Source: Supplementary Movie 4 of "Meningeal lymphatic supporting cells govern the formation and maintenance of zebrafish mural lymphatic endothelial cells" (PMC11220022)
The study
The authors examine cells in the zebrafish leptomeninges (inner brain membranes) that express the gene ependymin (epd), and their relation to nearby mural lymphatic endothelial cells (muLECs), which do not normally form vessels. They use live imaging and drug-induced cell ablation.

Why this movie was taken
It follows both cell types in a live larva, from 5 to 6.5 days post-fertilization (dpf), during and after metronidazole (Mtz). The fish is Tg(epd:EGFP-NTR; lyve1b:DsRed). Green is EGFP fused to nitroreductase (NTR) in epd-positive cells; NTR makes Mtz toxic, so the drug is meant to target these cells. Magenta is DsRed from lyve1b, a lymphatic endothelial marker that labels muLECs. At 5 dpf muLECs form a bilateral loop on the optic tectum. Mtz was given from 5 to 6 dpf. Single panel of the head, apparently a dorsal view; no untreated control is shown. The printed clock (hours:minutes) runs from 00:00 to 33:00; 100 frames, so about 20 min apart. Scale bar 200 µm.

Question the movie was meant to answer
What happens, if anything, to the green cells and to the magenta cells during and after Mtz treatment?

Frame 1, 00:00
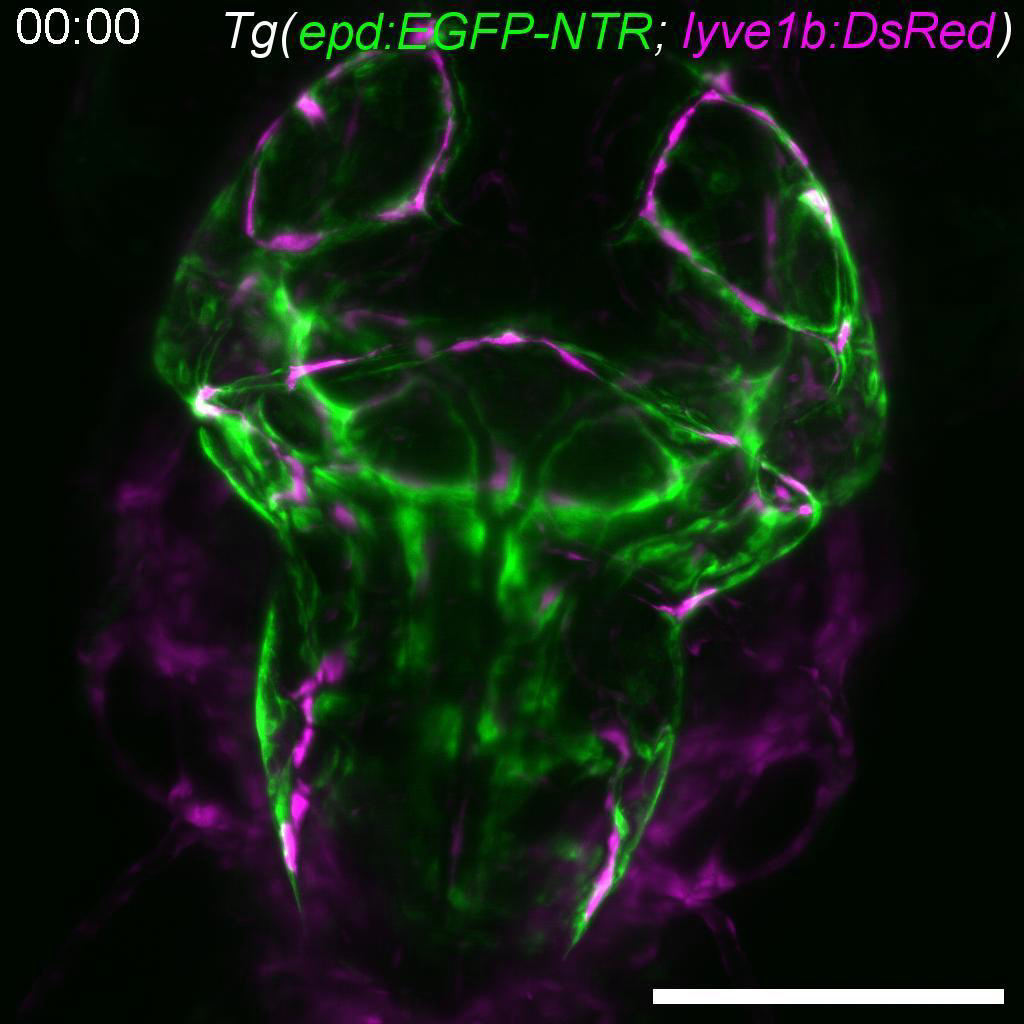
The leptomeninges wrap the larval brain in thin membranes, and two of their cell populations are marked here. The epd-positive cells form a lining; other work describes them as epithelial-like leptomeningeal barrier cells, related to meningeal fibroblasts but distinct from them (PMC12047863). Ependymin is a secreted glycoprotein abundant in fish cerebrospinal fluid. The muLECs are lymphatic endothelial cells that stay as individual cells instead of forming lumenized vessels. In other work they arise from venous endothelium, depend on Vegfc–Flt4 signalling, and take up macromolecules from around the brain (PMC5457137, PMC8067019).

Nitroreductase should convert Mtz into a DNA-damaging product inside epd cells, killing them over hours. Because muLECs lack the enzyme, any change in them would point to dependence on their neighbours. Reduced Mtz did not pass between cells in culture tests (PMC8215503), so bystander killing is less likely, though not excluded here.

At about 5 dpf both populations look intact. The epd cells form continuous sheets and fine strands along the brain's lateral margins, around the tectal lobes and across the hindbrain. The muLECs string out as elongated cells along the bilateral tectal loops, a chain crossing the midline, and the hindbrain edges. They run alongside epd strands almost everywhere, close enough for local support, although overlap in this view cannot prove contact. The more diffuse lyve1b signal outside the brain probably belongs to peripheral lymphatics and veins, a useful internal comparison.

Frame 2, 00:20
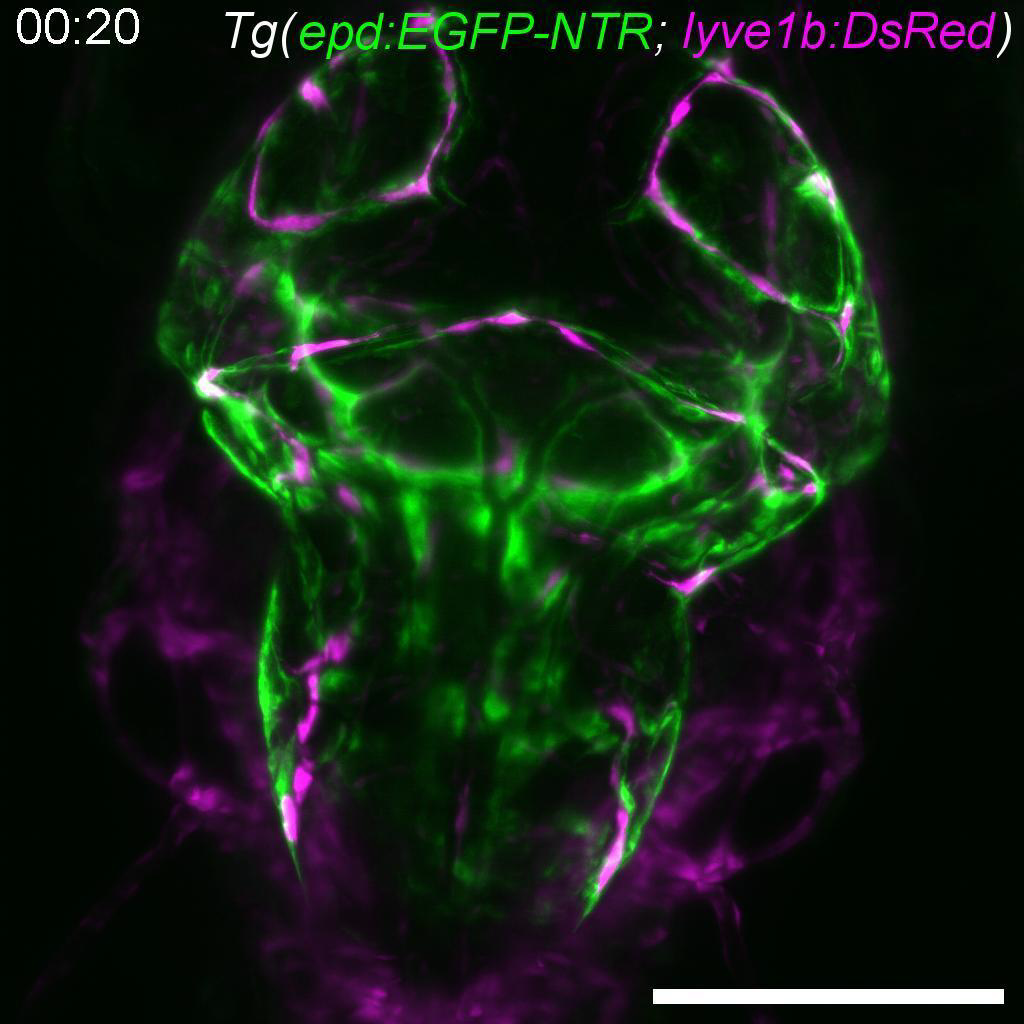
Neither population has visibly responded after the first 20 minutes. The epd cells still form unbroken sheets and fine strands around the tectum and hindbrain, with no rounding, blebbing or gaps. The muLECs keep the same elongated bodies in the same order along the tectal loops and the midline-crossing chain. The whole head has shifted forward slightly, carrying both cell types and the peripheral lyve1b vessels together, so this is not cell migration.

A lag is expected: Mtz must diffuse into the larva and be reduced by NTR, and damage must build up before the cells die, which in other NTR ablations generally takes hours. Some epd cells may already be injured without showing it. EGFP is a stable protein, so it could stay bright after a cell is committed to die, and a change in shape or fragmentation may appear before the signal fades. The close pairing of muLECs with epd strands therefore still serves as the baseline.

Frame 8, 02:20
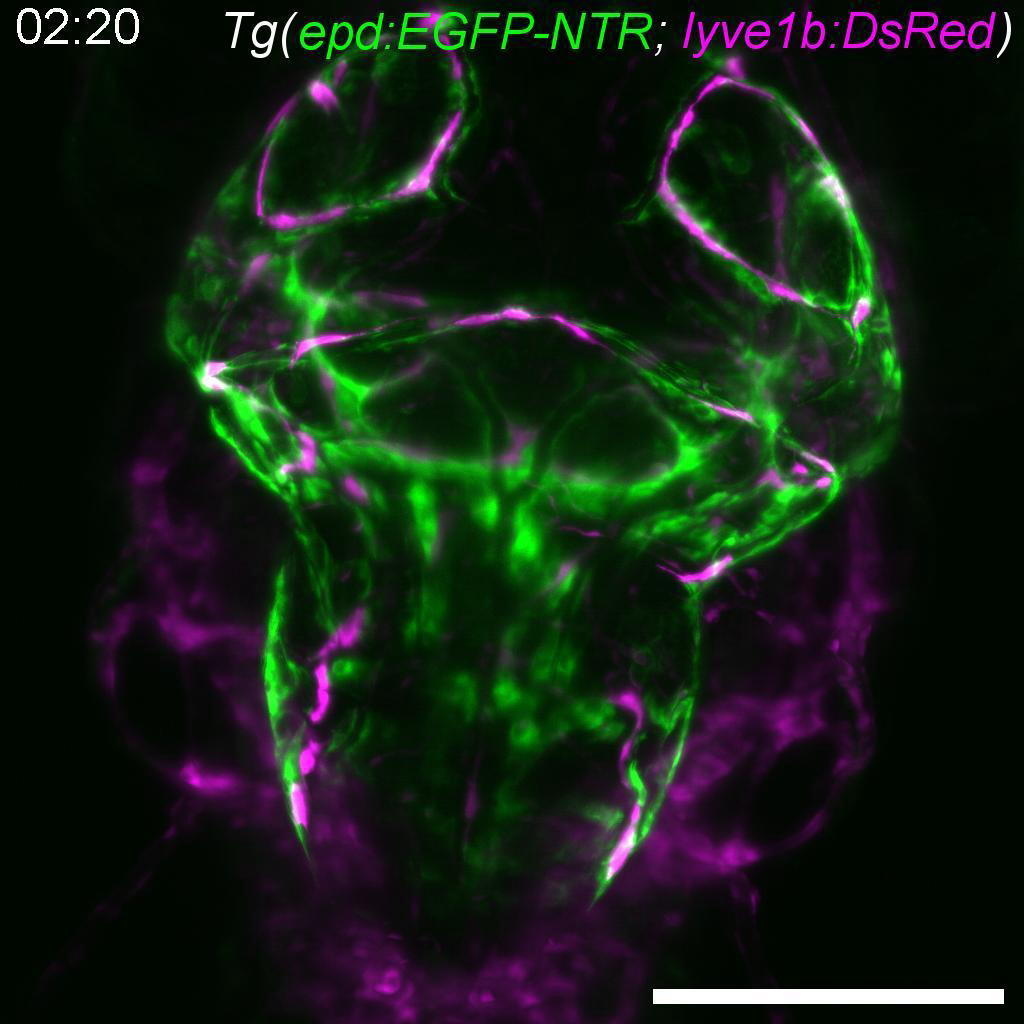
The epd cells are still holding the meningeal lining together more than two hours into the movie. Their sheets around the tectal lobes, the band at the tectum–hindbrain border and the tapered strands along the hindbrain edges all remain continuous and bright. Some epd patches over the hindbrain look a little rounder and more distinct, which could be early retraction. A small change in the tissue depth being imaged would look the same, so I would not call it cell death yet.

The muLECs keep their order along the tectal loops and the midline-crossing chain, but a few beside the hindbrain are already drawing in. One small cell is more compact, and the hindmost muLEC on the opposite side has pulled back its long front process, shortening from about 57 to 47 µm. Most others remain elongated, so this is not yet a collective response. Both populations and the peripheral vessels again shift together as the head moves.

NTR is probably already converting Mtz inside the epd cells, but any damage has yet to disrupt their architecture. MuLEC retraction this early could reflect a signal or tension change before visible epd injury, a direct drug or handling effect, or ordinary remodelling.

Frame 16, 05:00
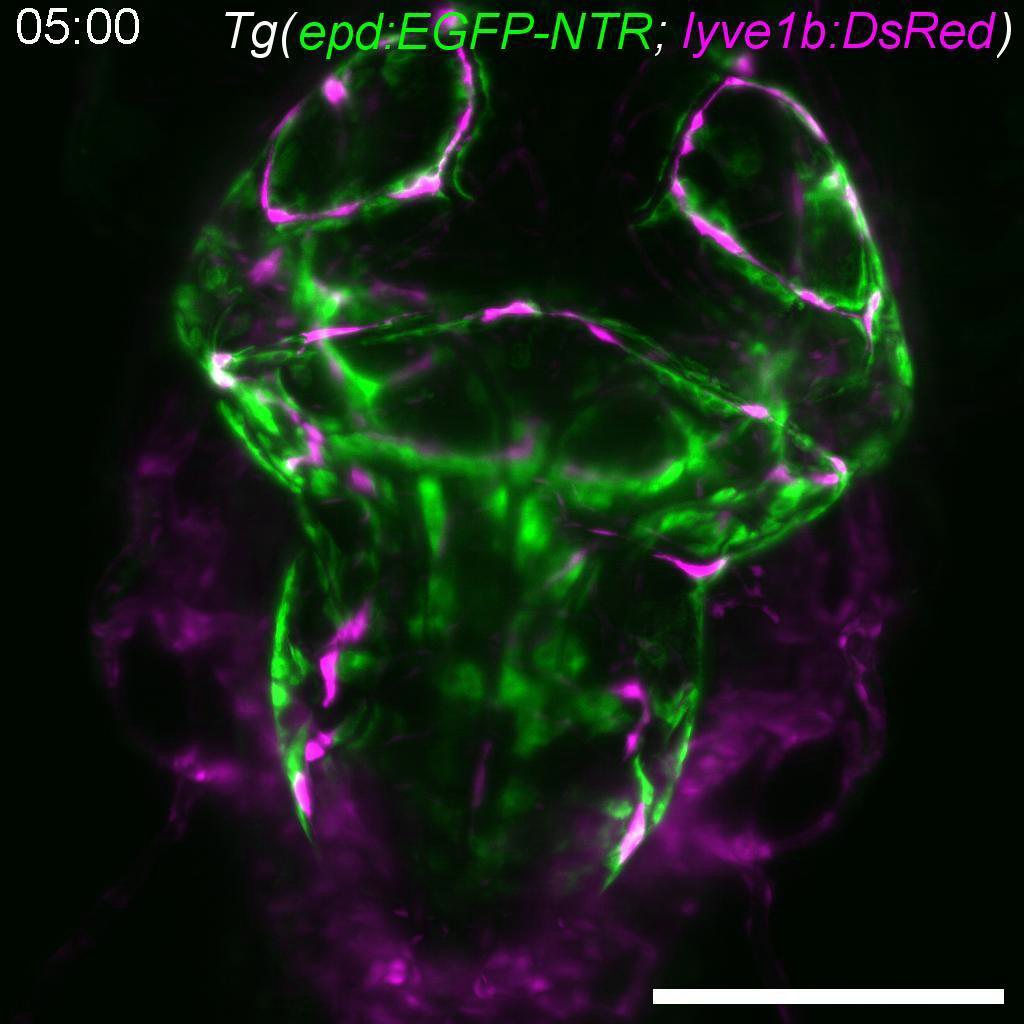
The epd cells now show the first convincing signs of injury, consistent with NTR-activated Mtz damage reaching the point where cell shape fails. Along one hindbrain edge, the smooth, tapered epd strand gradually becomes lumpy from about 04:00, with rounded bodies separating along it by 05:00. Epd cells at the tectum's lateral margin also look more patchy and rounded, while the fine curved strands just behind the midline-crossing chain fade. These cells are probably retracting and losing cohesion, but they keep their EGFP, so death is not established. Most of the border band remains in place.

The muLECs stay in position and none clearly disappears, but shortening is spreading. The hindmost cell that had begun to withdraw is now about 37 µm long, a third less than at the start, and thicker; several along the tectal loops, midline chain and hindbrain also have shorter bodies joined by thinner stretches. Because that withdrawal was under way before epd strands turned lumpy, it may answer stressed epd neighbours, lost local adhesion or signals, or the drug itself. A slight focus change, suggested by altered peripheral vessels, may add to the effect, so muLEC dependence remains unproven.

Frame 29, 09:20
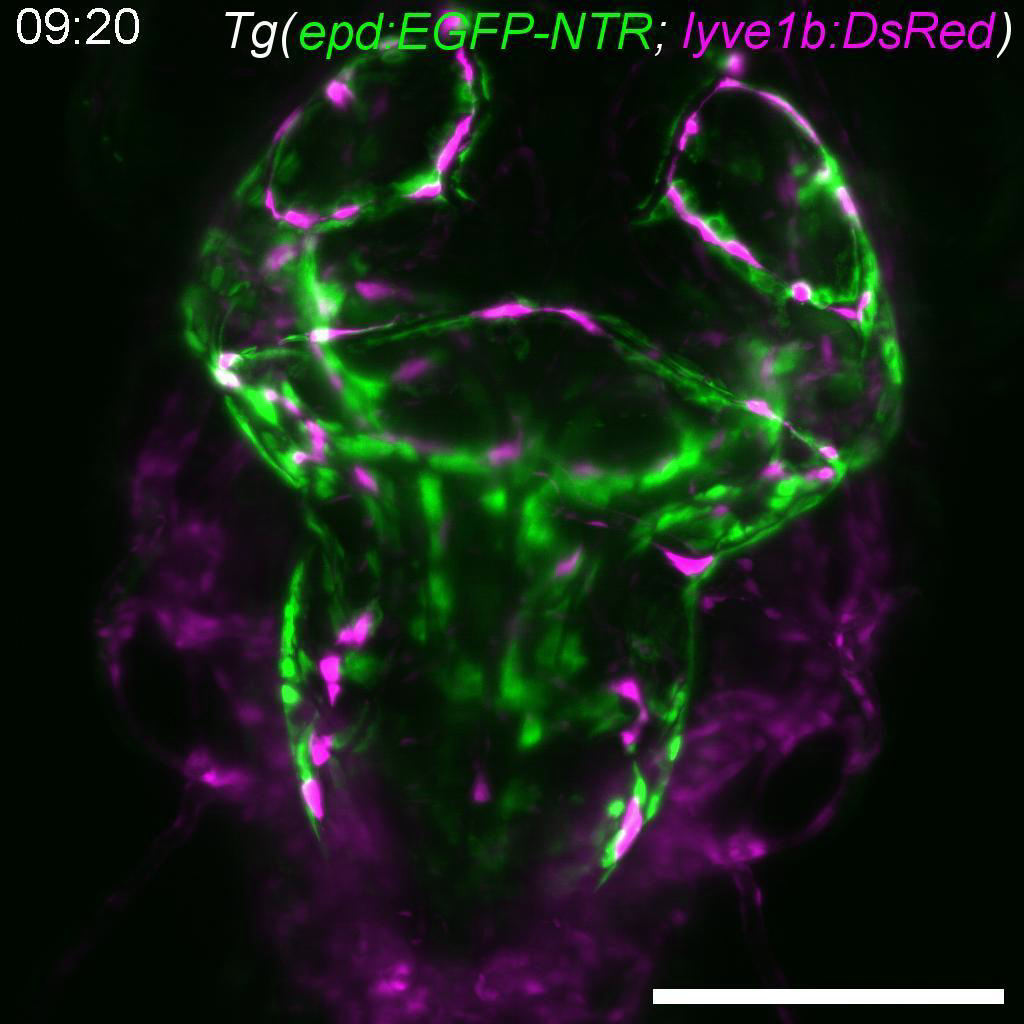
The epd cells are losing their stretched, sheet-like shape one by one, as expected from accumulating NTR-Mtz damage, but most are still present. Along both hindbrain edges, tapered strands have broken further into rows of compact, rounded bodies, and the border band looks patchier. Their EGFP remains bright, so retraction has clearly come before any wholesale loss. The cells have probably withdrawn processes and weakened their adhesions, while retained EGFP suggests many membranes are still intact.

The muLECs are now compacting more widely. Bodies along the tectal loops are shorter and more separate, the small midline hindbrain cell has shrunk from a spindle to a wedge, and one cell at the rear of a tectal loop has become a bright ball by 09:20. That ball could be a dying or detaching cell, although mitotic rounding would look similar. Peripheral lyve1b vessels keep their pattern, which argues mildly against general lymphatic toxicity. Lost support from epd cells is plausible, but bystander damage is not excluded.

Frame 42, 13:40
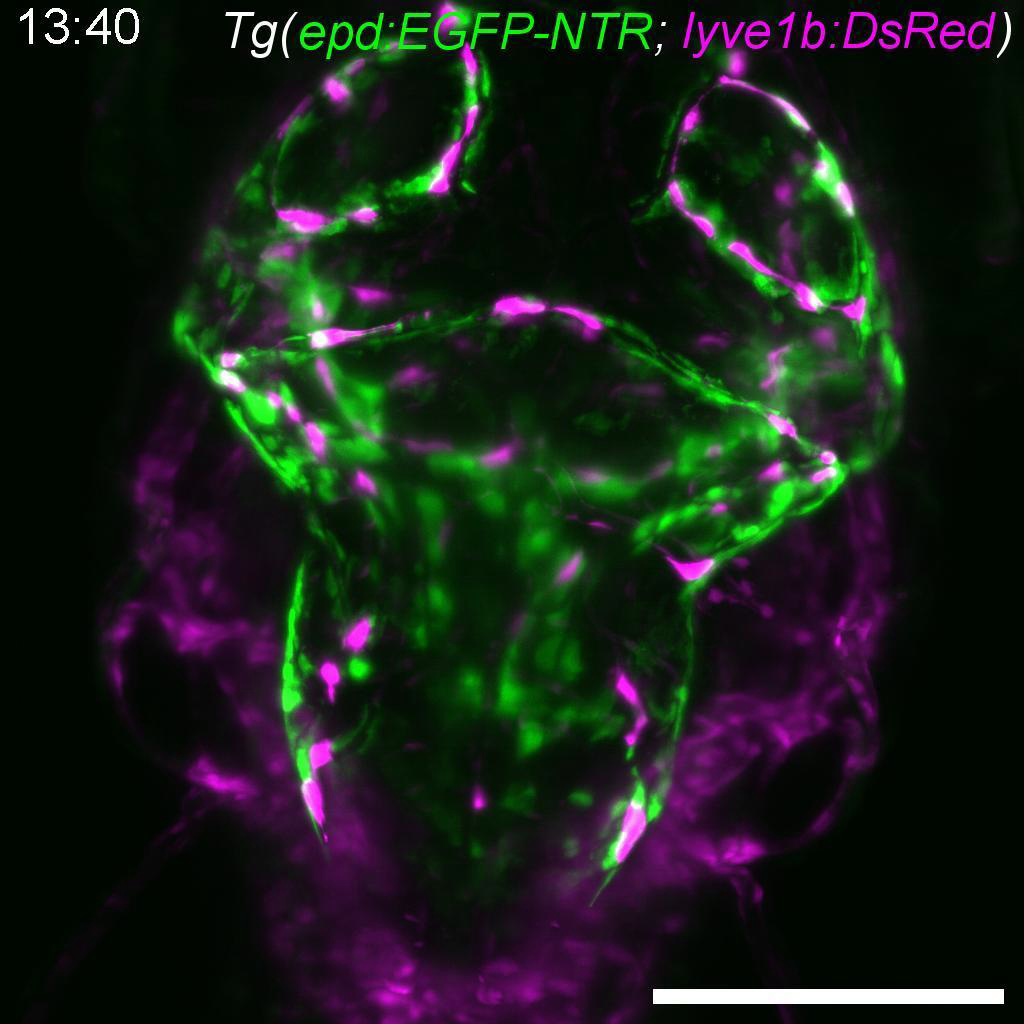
The epd lining is now coming apart in places as well as retracting. The band at the tectum–hindbrain border has dimmed and broken into separate patches, the lengthwise hindbrain strands have split into blurred blobs, and one hindbrain edge has lost many rounded bodies, leaving a thin strand. Yet epd signal over the whole brain has not fallen, and the strands beside the midline-crossing chain and much of the tectal margin stay bright. Most epd cells are therefore reshaped but still present. Some in the border band may be dying, though a focus shift may account for part of the dimming over the hindbrain.

The muLECs survive but are losing continuity with one another. From about 12:20, bodies along one tectal loop separate into distinct segments, the fine process in the midline chain becomes beaded, and hindbrain muLECs compact further. Beading probably reflects process retraction or fragmentation.

The rounded muLEC I flagged at 09:20 stays a ball only until 09:40 and has spread back along its loop by 10:20, so it was not dying; no daughter pair is clear, so division remains unproven. The peripheral lyve1b vessels still keep their pattern.

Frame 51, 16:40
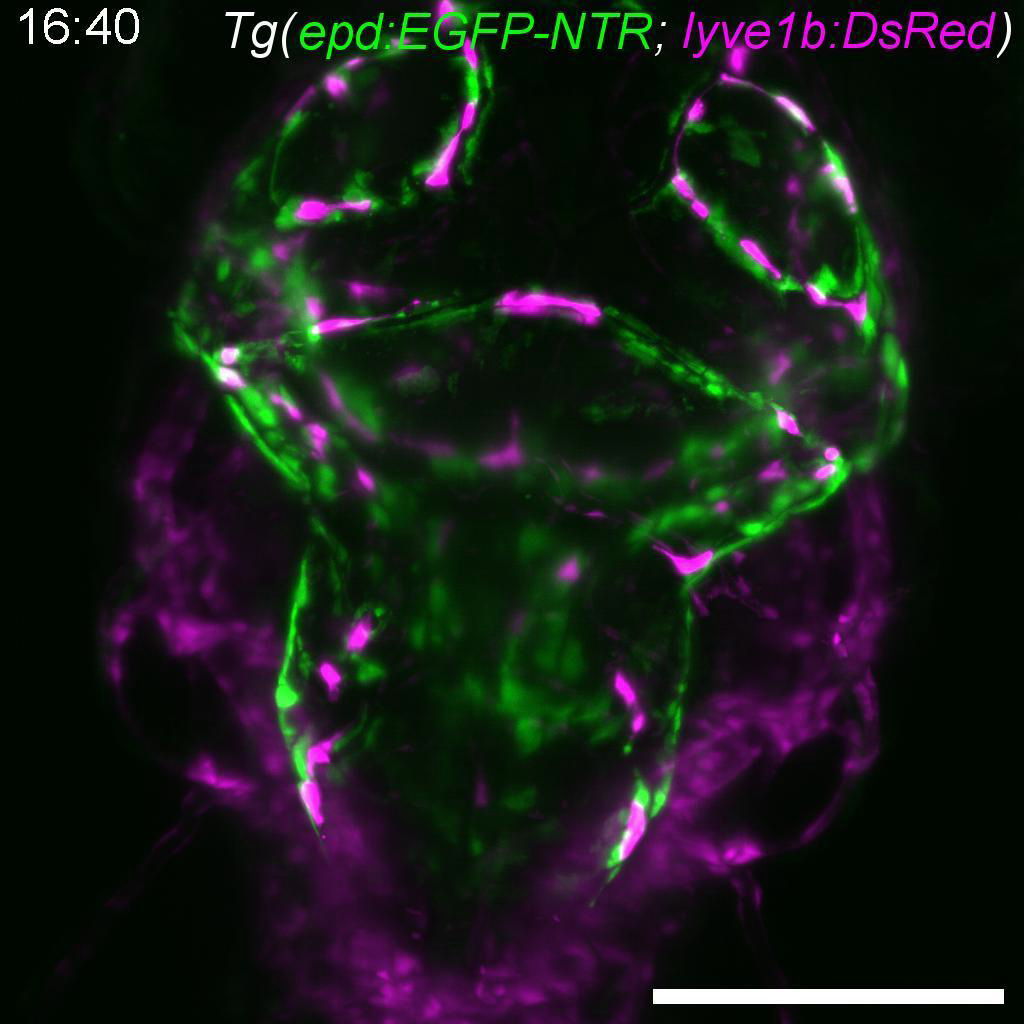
The epd cells now begin to be lost, not just reshaped, consistent with NTR-Mtz damage passing the point of survival: total epd signal drops below its starting level for the first time, after about 14:40. Beside the muLEC at the inner rear of one tectal loop, a bright epd patch persists to 16:00 but is reduced to specks by 16:20, a change fast enough for rupture or engulfment, though sudden retraction would look similar. A rounded epd body next to a hindbrain muLEC also breaks into faint patches, and the border band and hindbrain cells keep dimming. Lateral tectal strands still survive.

Most muLECs remain, but they keep withdrawing. The beaded process in the midline chain shrinks to a few puncta, and a hindbrain spindle becomes a compact body. The small midline hindbrain muLEC dims sharply after 15:20, the first candidate for muLEC death, though it may have left focus. The central midline pair's apparent merger follows motion streaking at 16:00, so it is not evidence of fusion. Peripheral lyve1b vessels still look intact. MuLEC decline alongside epd loss fits lost support, but bystander toxicity remains possible.

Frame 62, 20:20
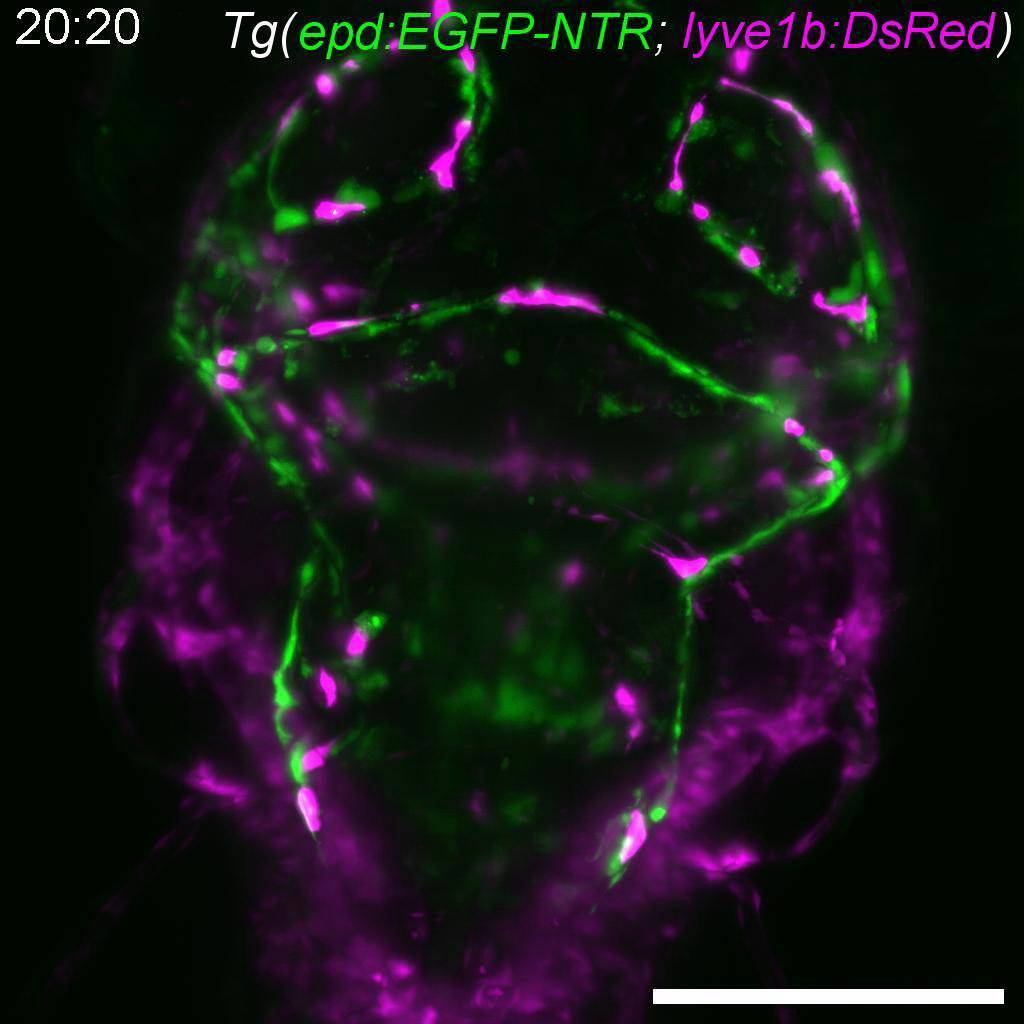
The epd cells are moving from retraction to clear loss, with damage now reaching the broad sheets; the bright epd area is only about half what it was at the start. At the tectum-hindbrain border, the patchy layer on both sides has thinned to narrow strands, and along the inner tectal loops epd cells have rounded up or broken into fine specks, probably debris awaiting clearance. Just behind the midline-crossing chain, ragged granular clusters of epd signal keep rearranging, perhaps fragments or debris inside unlabelled phagocytes. The midline-chain strand resists; its cells may express less NTR or receive less drug. A slight focus change may exaggerate the losses over the deeper hindbrain.

Most muLECs survive but lose more of their extended shape. One inner-loop cell rounds from a spindle into a ball and its neighbours pull apart. At the rear of the other loop, a muLEC has an epd speck at its margin by 17:40 that lies within its outline from 18:20 and stays with it, so this scavenger cell may have taken up epd debris, although the view cannot exclude a speck lying above it.

The midline hindbrain muLEC I flagged for death is still present, though dim. The central midline pair stays joined throughout, so that contact was not just motion blur, though fusion is unproven.

